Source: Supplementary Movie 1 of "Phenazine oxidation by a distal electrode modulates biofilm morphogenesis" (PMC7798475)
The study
The authors grow colony biofilms of Pseudomonas aeruginosa PA14 on agar containing a fully submerged carbon-foam electrode, and test whether oxidising an electron-shuttling compound at a distance affects biofilm development. The strain is Δphz, which makes no phenazines of its own; the synthetic phenazine PMS (phenazine methosulfate) can be added to the agar instead.

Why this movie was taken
It compares two otherwise identical setups with PMS (100 µM by the methods). Top row: no potential. Bottom row: electrode held at +200 mV vs. Ag/AgCl. Left: colour webcam image of the colony seen from above. Right: black-and-white output of a Laplacian edge-finding program, where white marks detected surface texture; glare and other reflections can also be detected. The agar contains Congo red and Coomassie blue. Colonies grew for 24 h at 25 °C before imaging and stimulation began. Images were taken every 30 min; the printed clock runs from 0 to 66 hours. No scale bar is shown.

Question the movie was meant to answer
How do the shape and surface of each colony change over time, and do the two conditions differ?

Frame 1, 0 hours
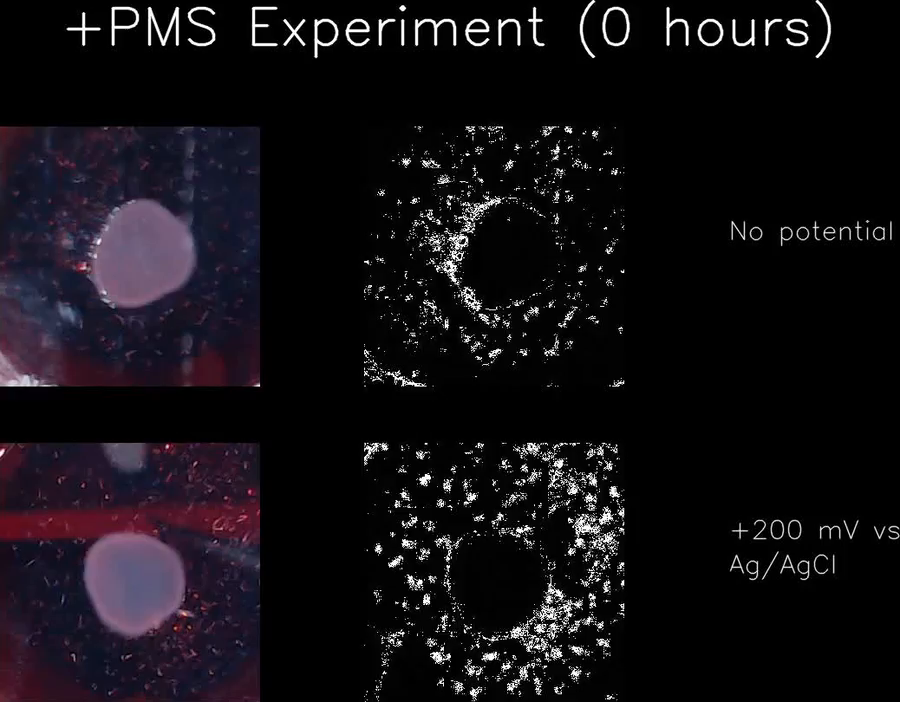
Each colony is a community of PA14 cells packed in a self-made matrix, fed from the agar below and supplied with oxygen mainly from the air above. In thick colonies, respiration uses up oxygen before it reaches the deeper cells, which then struggle to reoxidise NADH. From other work, PA14 normally eases this with phenazines, which carry electrons from starved cells to distant oxidants. Without them, Δphz colonies make more matrix, including the Congo red-binding polysaccharide Pel, and wrinkle early, gaining surface for oxygen uptake.

Here PMS can stand in as the shuttle: cells reduce it, and it must be reoxidised to be used again. In the unpoised setup, oxygen is probably the main oxidant; at +200 mV, the buried foam can also oxidise PMS without touching the cells. The experiment asks whether that remote recycling relieves the cells enough to alter colony form.

After 24 h of growth, both colonies are still compact, smooth discs of similar size with slightly uneven outlines. Neither has visible wrinkles, and the edge maps are essentially empty inside both; the marks outside come from the foam and glare, not from biofilm. The two therefore start from a comparable, unwrinkled stage, though their internal redox state cannot be seen.

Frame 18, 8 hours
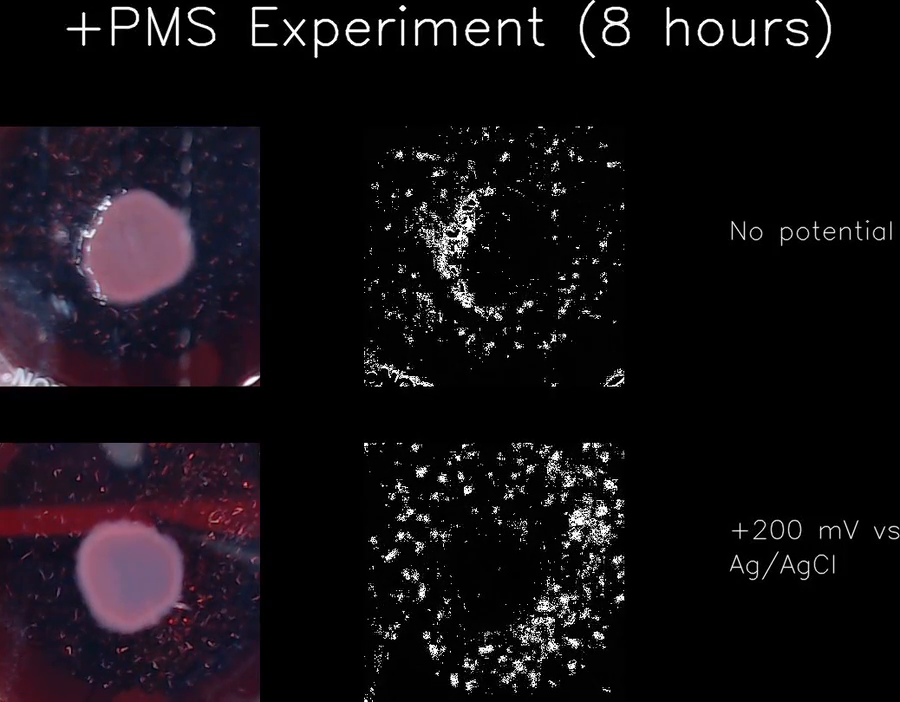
Both colonies are building up dye-binding material while still spreading slowly as smooth sheets. Each is only slightly wider than at the start, but its staining has shifted gradually toward Congo red, which fits continued matrix production, probably Pel; the dye also binds other matrix components and keeps diffusing in from the agar, so this does not measure Pel alone.

The unpoised colony stains fairly evenly, whereas the poised one stains more strongly in a broad rim around a greyer-blue centre. That centre was already bluer at 0 hours, so the contrast cannot yet be credited to the electrode; differences in thickness or in the balance of the two dyes could also produce it.

Neither colony has wrinkled: the edge maps inside them hold at most scattered specks, with no ridges. If the electrode is already reoxidising PMS and changing the cells' redox state, that has not yet produced a visible difference in surface form.

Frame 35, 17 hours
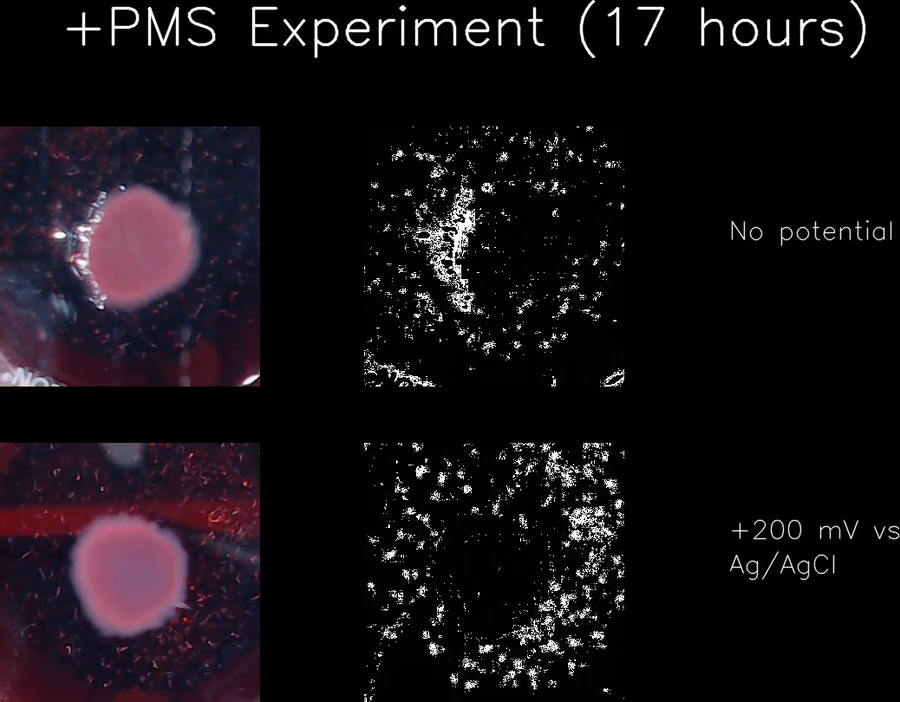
Both colonies keep accumulating matrix while growing outward slowly, and neither has wrinkled. Congo red staining deepens steadily, without a sudden switch, which fits continued secretion of Pel and other dye-binding material, although ongoing dye uptake from the agar could add to it.

The poised colony now has a pale, slightly scalloped fringe outside its strongly stained ring, and the unpoised colony has a smoother pale border of its own. These edges are probably the youngest, thinnest growth, where cells have had less time to build matrix and bind dye, so a pale fringe is not specific to the potential. The poised centre is also taking up more Congo red, so the centre-to-rim contrast noted earlier is softening a little and looks less like a fixed effect of the potential.

A faint line crosses the unpoised colony, but it has kept its place since the first hours while staining and size changed, and the edge map finds no ridge there. It is more likely a fixed mark or reflection than an early crease. If PMS recycling at the electrode is relieving the cells, the two surfaces do not yet reveal it.

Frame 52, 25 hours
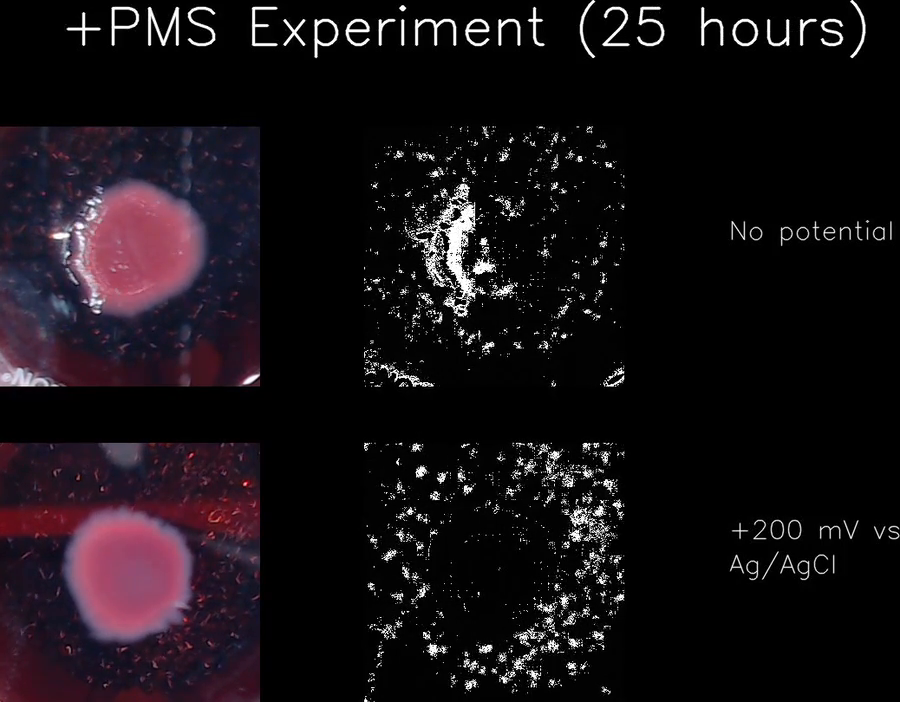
The unpoised colony has begun to roughen, while the poised one still grows as a smooth sheet. The change came late: its interior stayed flat until about 22 to 23 hours, a small textured patch appeared well inside the colony near 24 hours, and by 25 hours separate arcs of fine glints had joined it just inside the colony's starting edge. Most of the middle and the outer margin are still smooth. Glare contributes to the edge-map marks, but new glints within the colony suggest the surface itself is tilting or buckling. Probably matrix-stiffened older growth, held by the agar and neighbouring cells, is coming under compression as cells keep adding material; in other P. aeruginosa biofilms, growth under confinement drives buckling once compression overcomes adhesion (PMC9208754).

The poised colony also binds more Congo red, now almost to its centre, and its pale fringe has widened. Matrix therefore still seems to accumulate there without visible folding. That fits electrode-recycled PMS easing oxidant limitation and delaying wrinkling, but one pair at onset cannot exclude ordinary colony-to-colony variation.

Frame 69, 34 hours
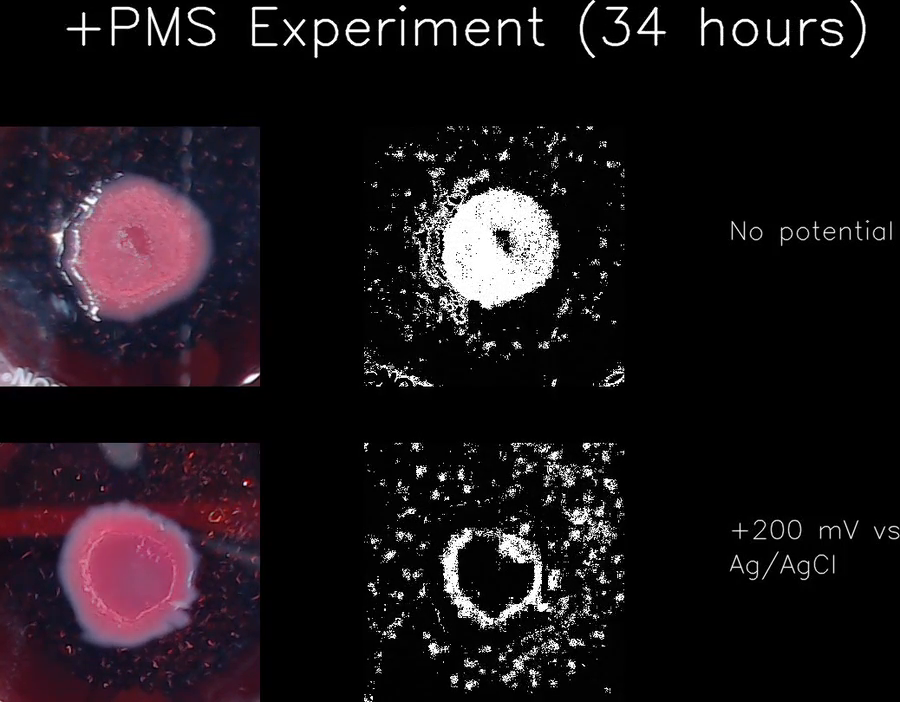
Both colonies are now wrinkling, but the poised one began about 7 hours later, so the potential is associated with a delay rather than a block. In the unpoised colony, texture closed into a ring by 27 hours and then filled inward, leaving only a small smooth patch near the centre and a smooth outer margin. This persistent spread shows that the roughening was real. The poised colony showed its first glints at about 30 hours, in one inner sector and as a short ridge at the adjoining colony border. A broken ring followed by 32 hours and had nearly closed by 34, with most of its centre and its broad fringe still flat.

In both colonies a few inner folds preceded the ring, and the ring then formed a little inside the 0-hour edge. Folding may therefore favour a boundary in the older growth, perhaps the rim of the original inoculum, where thickness or stiffness changes. The delay fits PMS, reoxidised at the electrode, sparing cells from oxidant limitation for longer; from other work, an alternative oxidant, nitrate, also suppresses wrinkling in Δphz (PMC5697931). Redox state is not visible here, and a single pair cannot rule out colony-to-colony variation.

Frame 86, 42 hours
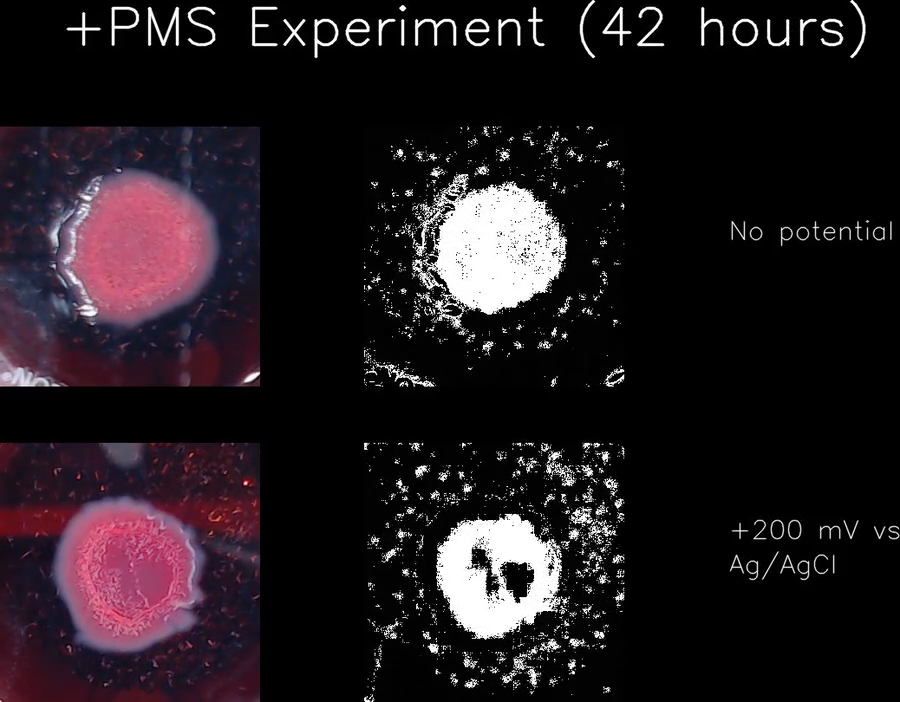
The poised colony is now buckling through its interior, following the unpoised colony's course hours later and more slowly. Its ring closed by about 35 hours and then thickened both inward and outward. Isolated folds appeared in the flat centre, and between about 38 and 41 hours they linked into a chain across it, leaving two smooth patches at 42. Such a chain suggests that compression in the stiff centre is released along a weak line, probably because growth around it keeps pushing inward.

Meanwhile the short ridge at one side of the poised border has lengthened into a continuous raised fold, with a pale fringe growing beyond it.

The unpoised colony lost its last smooth patch by about 36 to 37 hours and has since extended texture slowly into its margin. Texture covered half of its original disc within about 4 hours of onset and nearly all of it within 9 to 10; the poised colony needed 5 to 6 hours for half and is only about four-fifths covered after 12. The potential is thus associated with slower infill as well as later onset.

The poised folds form longer, tangled and more contrasting ridges; the unpoised surface has become duller since 28 hours. Thickness or matrix stiffness could set that difference, but lighting also differs, and the edge map cannot report fold height.

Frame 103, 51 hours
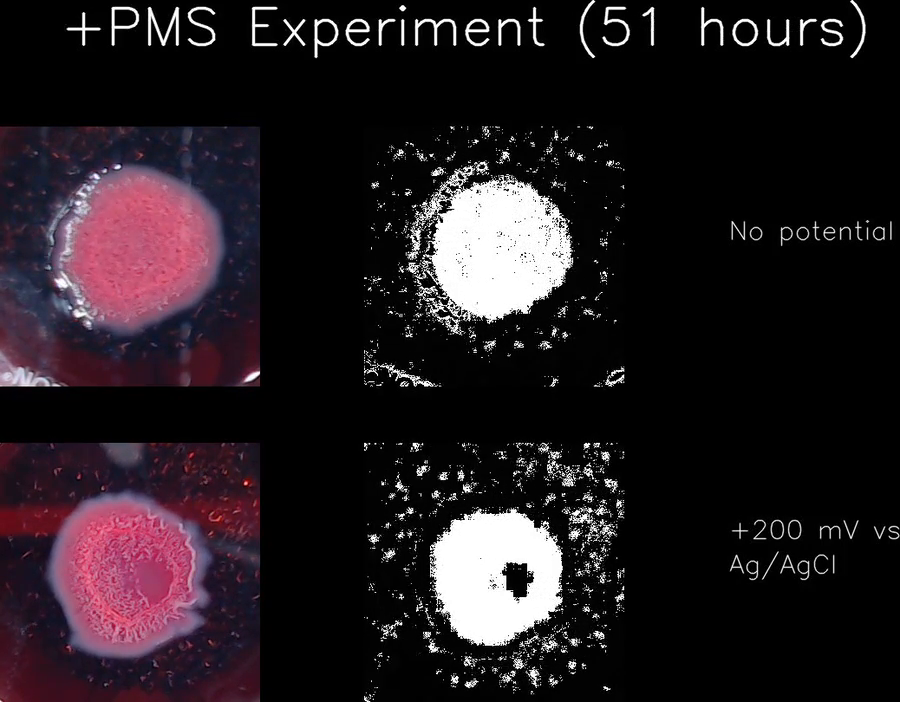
The poised colony is still folding its interior, but unevenly. One of its two smooth patches filled with fine folds, mostly by about 45 hours and almost completely by 51. The other, across the central crease, barely shrank. Folding probably needs compression above a threshold, and that region may be softer, thinner or already relieved by the crease beside it; a local difference in matrix or attachment to the agar is also possible.

The poised colony thus remains incompletely folded about 20 hours after onset, whereas the unpoised one lost its last smooth patch in roughly 13. Even the patch that did fill took longer than the whole unpoised interior, so the slower completion does not rest only on the patch that stayed flat.

Both colonies keep widening slowly by similar amounts, with folds following into the older margin behind a smooth young fringe. On one side of the poised colony the raised ridge has stayed nearly in place while the fringe grew past it. Similar spread argues against a large growth defect at +200 mV and fits altered redox balance, though thickness and redox state remain unseen.

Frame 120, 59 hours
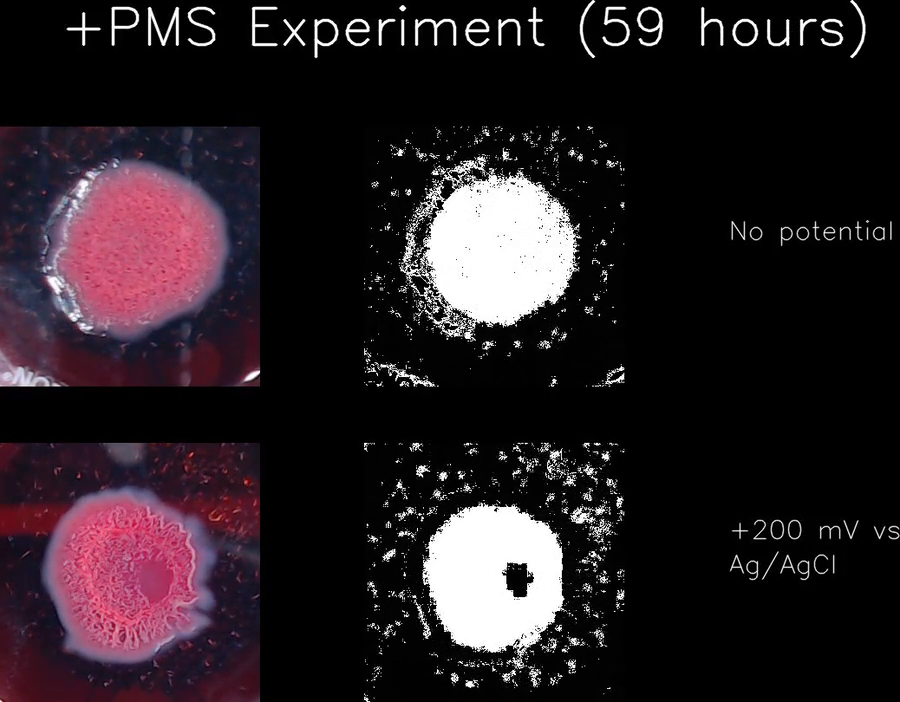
Both colonies have nearly stopped recruiting new interior area into folds, and new texture now appears mainly at their margins. In the poised colony, the last flat specks of the nearly filled patch closed by about 54 to 55 hours, but the patch across the crease has almost kept its size and shape. That patch stains as strongly as its folded neighbours, which weakens the idea that it simply lacks matrix. It more likely has too little compression left, because surrounding folds absorb new growth, or it grips the agar differently.

Around the poised rim, folds have advanced outward and, most clearly along one side, lengthened along the radius, as expected if growth lengthens the circumference faster than the sheet can spread. Near that side, a second raised ridge appeared at the colony border from about 52 hours and has lengthened since, so the thin edge can also lift or buckle.

The unpoised surface, already fully textured, has become more strongly pitted without its pits clearly widening, so existing folds probably deepen as material is added. Both colonies still widen slowly behind smooth fringes, so growth at the edge continues.

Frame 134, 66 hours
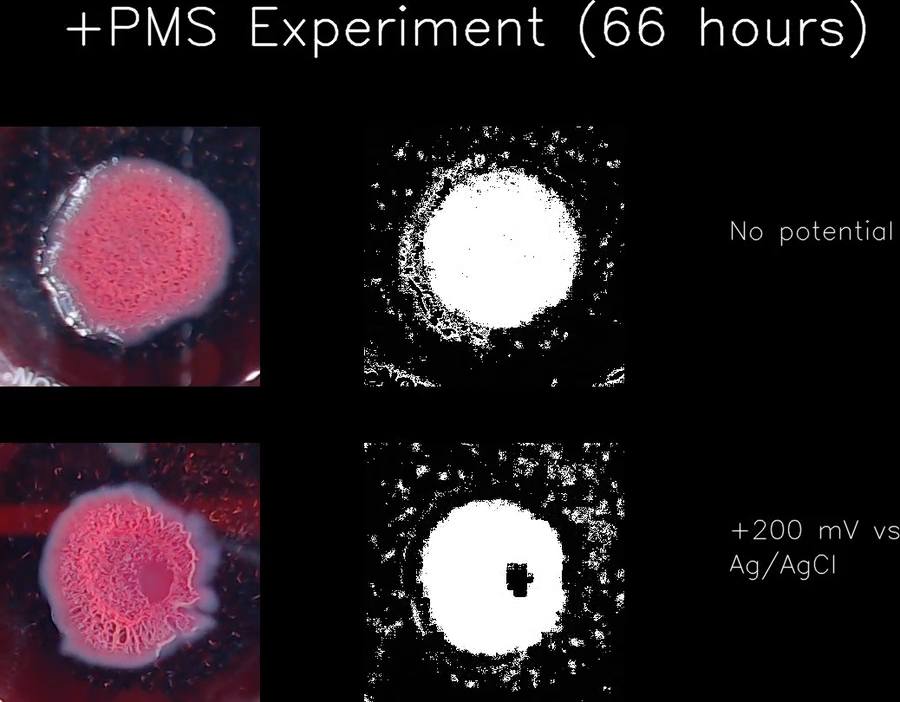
Both colonies have settled into a mature folded form and now change mainly by slow growth at the edge. Each has widened slightly behind its smooth young fringe, and folds have followed into the older margin. In the unpoised colony this advance is fairly even, and its pits have become still more pronounced. In the poised one folds advanced around most of the rim, but barely on the side nearest the flat patch, where the first raised ridge has held its place while a lobed fringe grew beyond it. That ridge may be absorbing growth locally, which could also leave the nearly unchanged patch under too little compression to buckle.

Over the whole movie, the clearest differences are the delay of about 7 hours in wrinkling at +200 mV and the slower infill that followed, with little difference in spread. This fits PMS carrying electrons to the buried electrode and easing the cells' shortage of oxidant, but not enough to prevent folding. Without replicates or a poised colony lacking PMS, the movie cannot exclude colony variation or PMS-independent effects of the potential.

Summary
Each colony is a sheet of PA14 cells in self-made matrix, getting oxygen mainly from the air above. From other work, Δphz cells short of oxidant make more matrix and wrinkle. PMS can carry their electrons away if something reoxidises it: oxygen, or here the poised foam.

Both colonies began as smooth discs of similar size and bound more Congo red over the first day, consistent with matrix build-up. The unpoised colony began to roughen at 23 to 24 hours, formed a textured ring by 27 and lost its last smooth patch by about 36 to 37. The poised colony stayed smooth until about 30 hours, formed a nearly closed ring by 34, was crossed by a chain of folds between 38 and 41, and filled in by 54 to 55, except for one flat patch. A raised ridge also rose at one side of its border from about 30 hours and stayed nearly in place as the fringe grew past. Both then changed mainly at their margins, while the unpoised pits deepened in contrast; both ended about 1.8 times their starting width. Probably, matrix-stiffened growth held by the agar buckled under compression.

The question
The movie answers the question partly. Both colonies spread slowly and similarly, and both changed from smooth to folded: a few inner folds, a ring, then the rest of the interior. They differ most clearly in timing: wrinkling began about 7 hours later at +200 mV and then filled in more slowly. Texture covered half of the original disc by about 27 hours without potential and 36 with it, and nine-tenths by about 32 and 47. At 25 hours only the unpoised colony is textured; at 34 hours it is almost filled while the poised one has little more than a ring; at 51 and 66 hours both are largely folded, the poised one with longer, more contrasting ridges and a flat patch. Remote PMS oxidation could explain the delay, and nitrate, another oxidant, also suppresses wrinkling in Δphz (PMC5697931). One colony per condition, no poised colony without PMS and no redox readout leave the cause unproven.

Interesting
First, in both colonies the ring formed a little inside the 0-hour edge, by about 15 to 20% of the starting radius. It may mark the rim of the original inoculum drop, where thickness or stiffness changes. I am moderately confident of the position, less of the cause. Marking the drop's edge at spotting, starting the potential at different colony ages and sectioning the ring would test it.

Second, one patch in the poised colony stayed flat from about 42 to 66 hours, shrinking only slightly despite strong staining. It lies beside the border ridge that scarcely moved. It may lack compression because nearby folds absorb growth, or grip the agar differently. The arrest is clear; its cause is a guess. Cutting around the patch to see whether it recoils, and repeating the colony, would test this.

Third, the poised colony ends with long tangled ridges, radial along part of its margin, the unpoised one with small pits. The sheets may differ in thickness or stiffness, but lighting and chance could contribute, so confidence is low. Replicate height maps, thin sections and stiffness measurements, with and without PMS, would help.

